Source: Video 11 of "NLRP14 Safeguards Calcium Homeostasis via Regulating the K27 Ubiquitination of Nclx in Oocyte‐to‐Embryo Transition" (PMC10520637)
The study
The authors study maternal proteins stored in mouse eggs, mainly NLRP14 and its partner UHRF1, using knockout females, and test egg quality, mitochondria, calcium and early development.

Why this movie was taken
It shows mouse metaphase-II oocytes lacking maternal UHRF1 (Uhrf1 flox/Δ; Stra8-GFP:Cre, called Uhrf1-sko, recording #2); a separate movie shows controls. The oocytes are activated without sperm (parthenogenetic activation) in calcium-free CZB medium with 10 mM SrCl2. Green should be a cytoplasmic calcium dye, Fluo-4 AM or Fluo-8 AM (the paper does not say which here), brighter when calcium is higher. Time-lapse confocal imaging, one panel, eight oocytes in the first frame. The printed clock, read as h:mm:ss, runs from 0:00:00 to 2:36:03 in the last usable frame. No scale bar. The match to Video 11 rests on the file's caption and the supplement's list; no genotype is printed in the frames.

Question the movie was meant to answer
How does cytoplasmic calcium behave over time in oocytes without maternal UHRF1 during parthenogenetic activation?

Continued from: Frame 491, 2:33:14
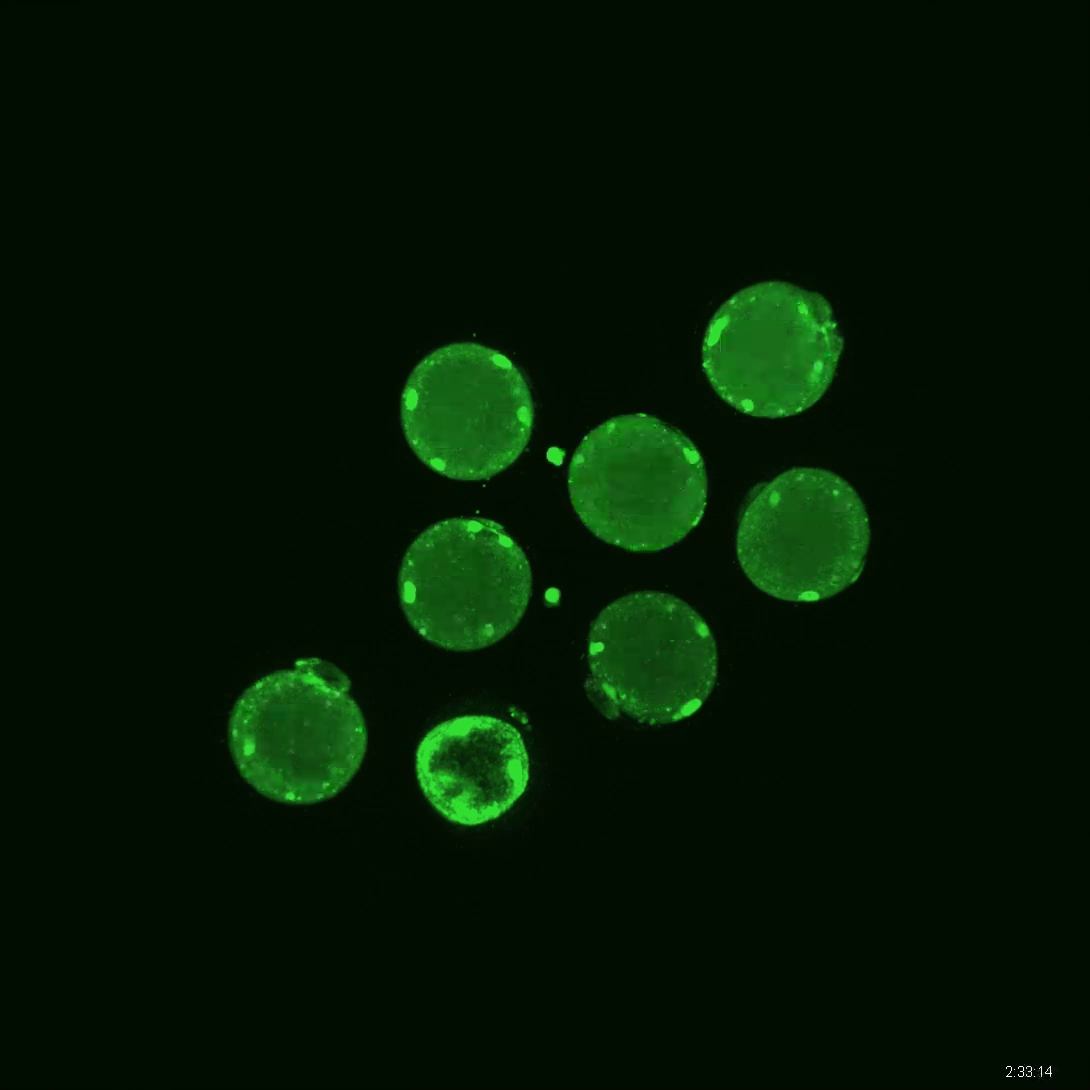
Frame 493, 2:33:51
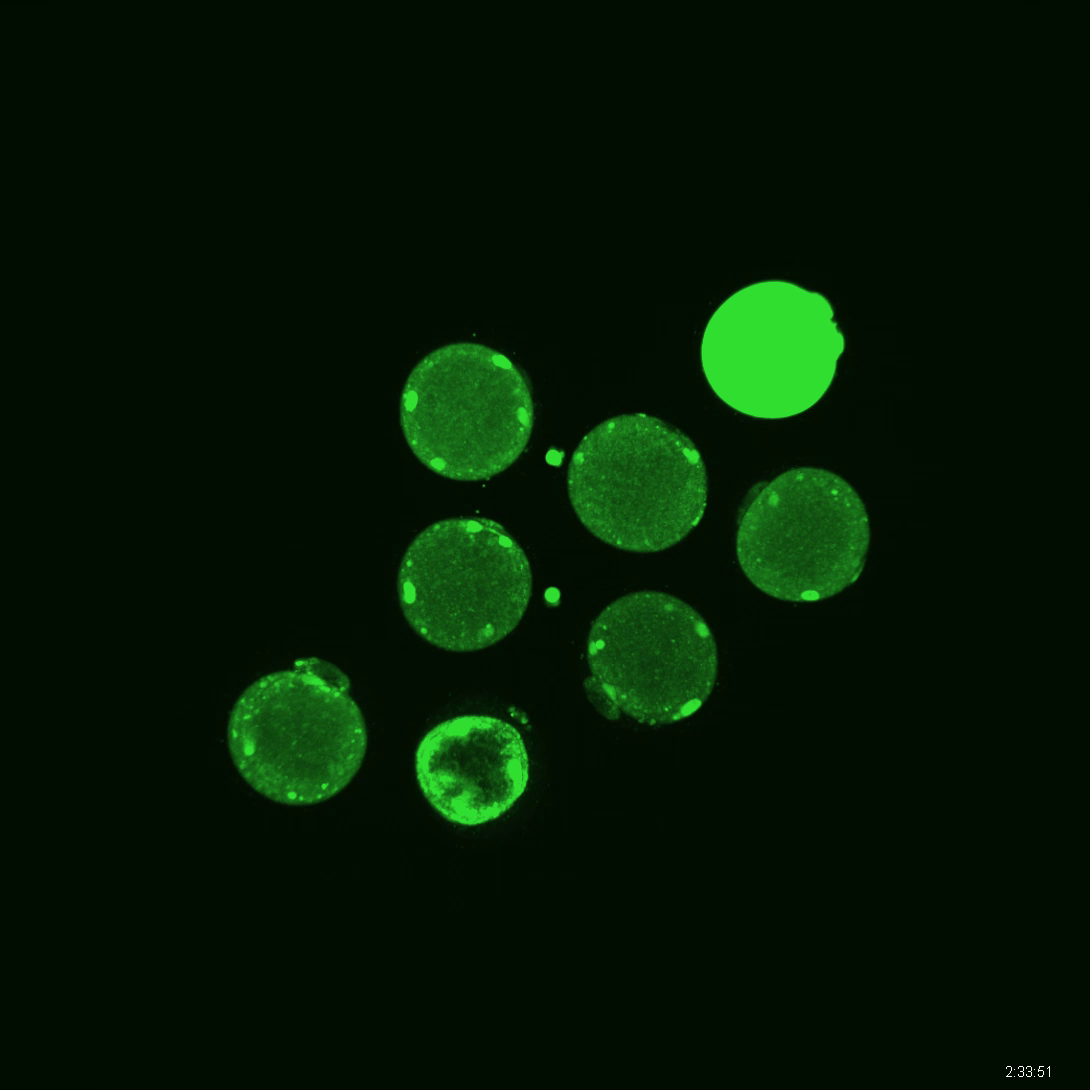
The rhythmic outlying egg fires its next full calcium pulse, which confirms that its slow upward drift was a run-up. After brightening slightly over about three minutes, its whole cytoplasm saturates the dye signal within 37 seconds. That switch from slow to fast fits a refilled endoplasmic reticulum leaking more and more until IP3 receptors open regeneratively, much as in the first pulse of the movie. Saturation hides both the starting point and the true peak.

This pulse starts about sixteen and a half minutes after its last one began, following gaps of about eleven, twelve, thirteen and fourteen minutes. The slowing is therefore steady, perhaps because stores recharge more slowly without external calcium or because IP3 receptors become less sensitive as the egg leaves meiosis. It is not peculiar to this egg: most of the other survivors also fire further apart than they did in the first hour of pulsing. None of this can be tied to UHRF1 loss without controls.

Its notched cortical outgrowths, faint before, saturate with the egg, so they probably still share its cytoplasm. The other six survivors stay near baseline, again favouring independent pacemakers, and the lysed egg does not pulse.

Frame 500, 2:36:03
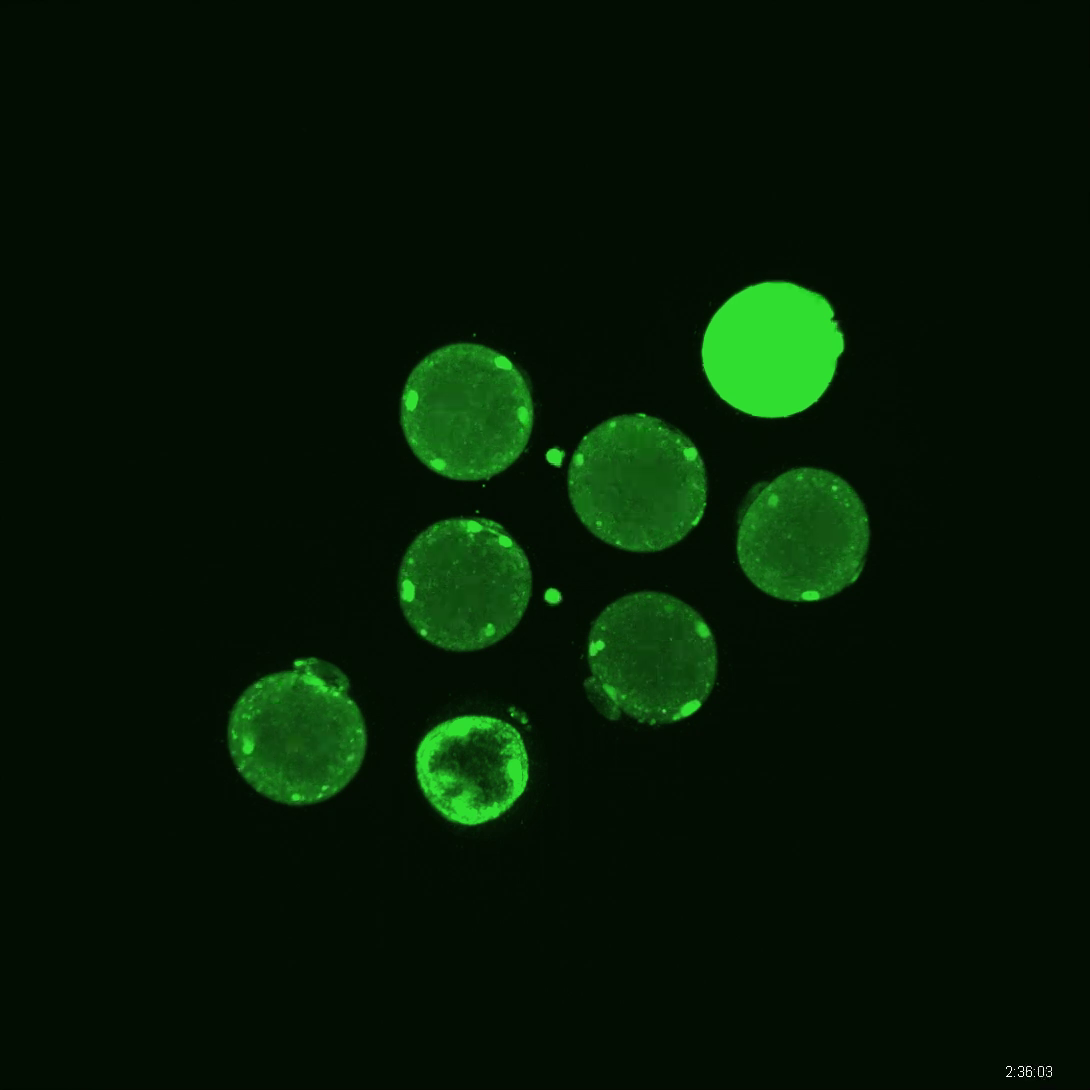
The rhythmic outlying egg sustains its calcium pulse to the end of the recording, its cytoplasm still saturated 2 minutes 12 seconds after it was first seen there. IP3 receptors are probably still releasing enough calcium, with strontium, to match SERCA and plasma membrane pumping, though saturation would hide an early decline. Its previous pulses lasted about three and a half minutes, so it is cut off before its expected shut-off. The thin edge of one outgrowth looks slightly dimmer in the last frame, but a single frame cannot show that the signal is falling.

The other six survivors stay near baseline, none in a run-up, and the smoother cytoplasm in all eggs is compression. The lysed egg's remnant stays bright but never pulses.

Overall, eggs lacking maternal UHRF1 can start, end and repeat calcium release for more than two and a half hours without external calcium. Long first plateaus and lysis both occur in normal mouse eggs in strontium (PMC7846092), so neither is a defect by itself. Whether their length, the pulse number or the slowing is abnormal requires the control movie.

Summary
Strontium stands in for sperm here: in other work it enters through the plasma membrane and acts through IP3 receptors (PMC7846092), so the endoplasmic reticulum probably releases calcium regeneratively. SERCA and plasma membrane pumps then clear the cytoplasm and recharge the store. All eight eggs start quiet at 0:00:00. The first fires by 0:07:49 and all by 0:16:34. First responses are plateaus of about 6 to 80 minutes. Two outlying eggs clear theirs and refire at 0:24:42 and 0:28:46, while six clustered eggs stay elevated and creep upward. One of those six swells, spills dye and empties from 0:36:54. By 1:08:29 five survivors pulse repeatedly; the central egg joins at 1:12:30 and its neighbour at 1:40. Later pulses last about three minutes, and many saturate the dye. Each egg keeps its own schedule, and most slow with time. Cortical outgrowths appear on several eggs, perhaps second polar bodies. One egg is still in a pulse at 2:36:03, with the other six survivors between pulses.

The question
Eggs lacking maternal UHRF1 start, end and repeat calcium release for over two and a half hours, each independently. The seven survivors each make 6 to 12 pulses, and all seven still pulse after two hours. In the study's matched control recording, nine of ten eggs respond, later (about 12 to 30 minutes), with first responses no longer than about 14 minutes and 3 to 9 pulses; only two of ten pulse after two hours. The other UHRF1-deficient recording agrees on persistence: all ten eggs pulse, 8 to 13 times, and all continue past two hours, though most of its first plateaus are short. So UHRF1 loss appears to make oscillation earlier and more persistent, not weaker. This is suggestive only: it rests on one recording per group, dye loading and the moment of strontium addition may differ, and the study's separate NLRP14 control eggs keep pulsing near three hours. Saturation hides peaks, and genotype rests on captions.

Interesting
1. Signal between pulses ends about three to four times its starting level, and cortical patches and free debris brighten too. A control egg that never pulsed also brightens nearly fivefold, so the rise needs neither pulses nor UHRF1 loss. Continuing dye or strontium loading is likelier than failed clearance. A ratiometric dye, plus dye-loaded eggs without strontium, would separate these.

2. One egg lyses after a 20-minute climbing plateau: it swells about 5% in radius, leaks dye, then shrinks, and its remnant slowly brightens without pulsing. Lysis is clear, its cause unknown; normal eggs also lyse after sustained elevation in strontium, and long first plateaus occur in them too (PMC7846092). Counting lysis and plateau length across genotypes and light doses would test this.

3. Pulses spread out in six of the seven survivors, for example from about eight to seventeen minutes in the rhythmic egg and five to eleven in the central egg. Control eggs slow or stop too, so slowing itself is normal here. Slower store refilling without external calcium, or IP3-receptor desensitisation at meiotic exit, could cause it; UHRF1 loss may delay the stop. Store-calcium and IP3-receptor measurements with a chromatin marker would help.

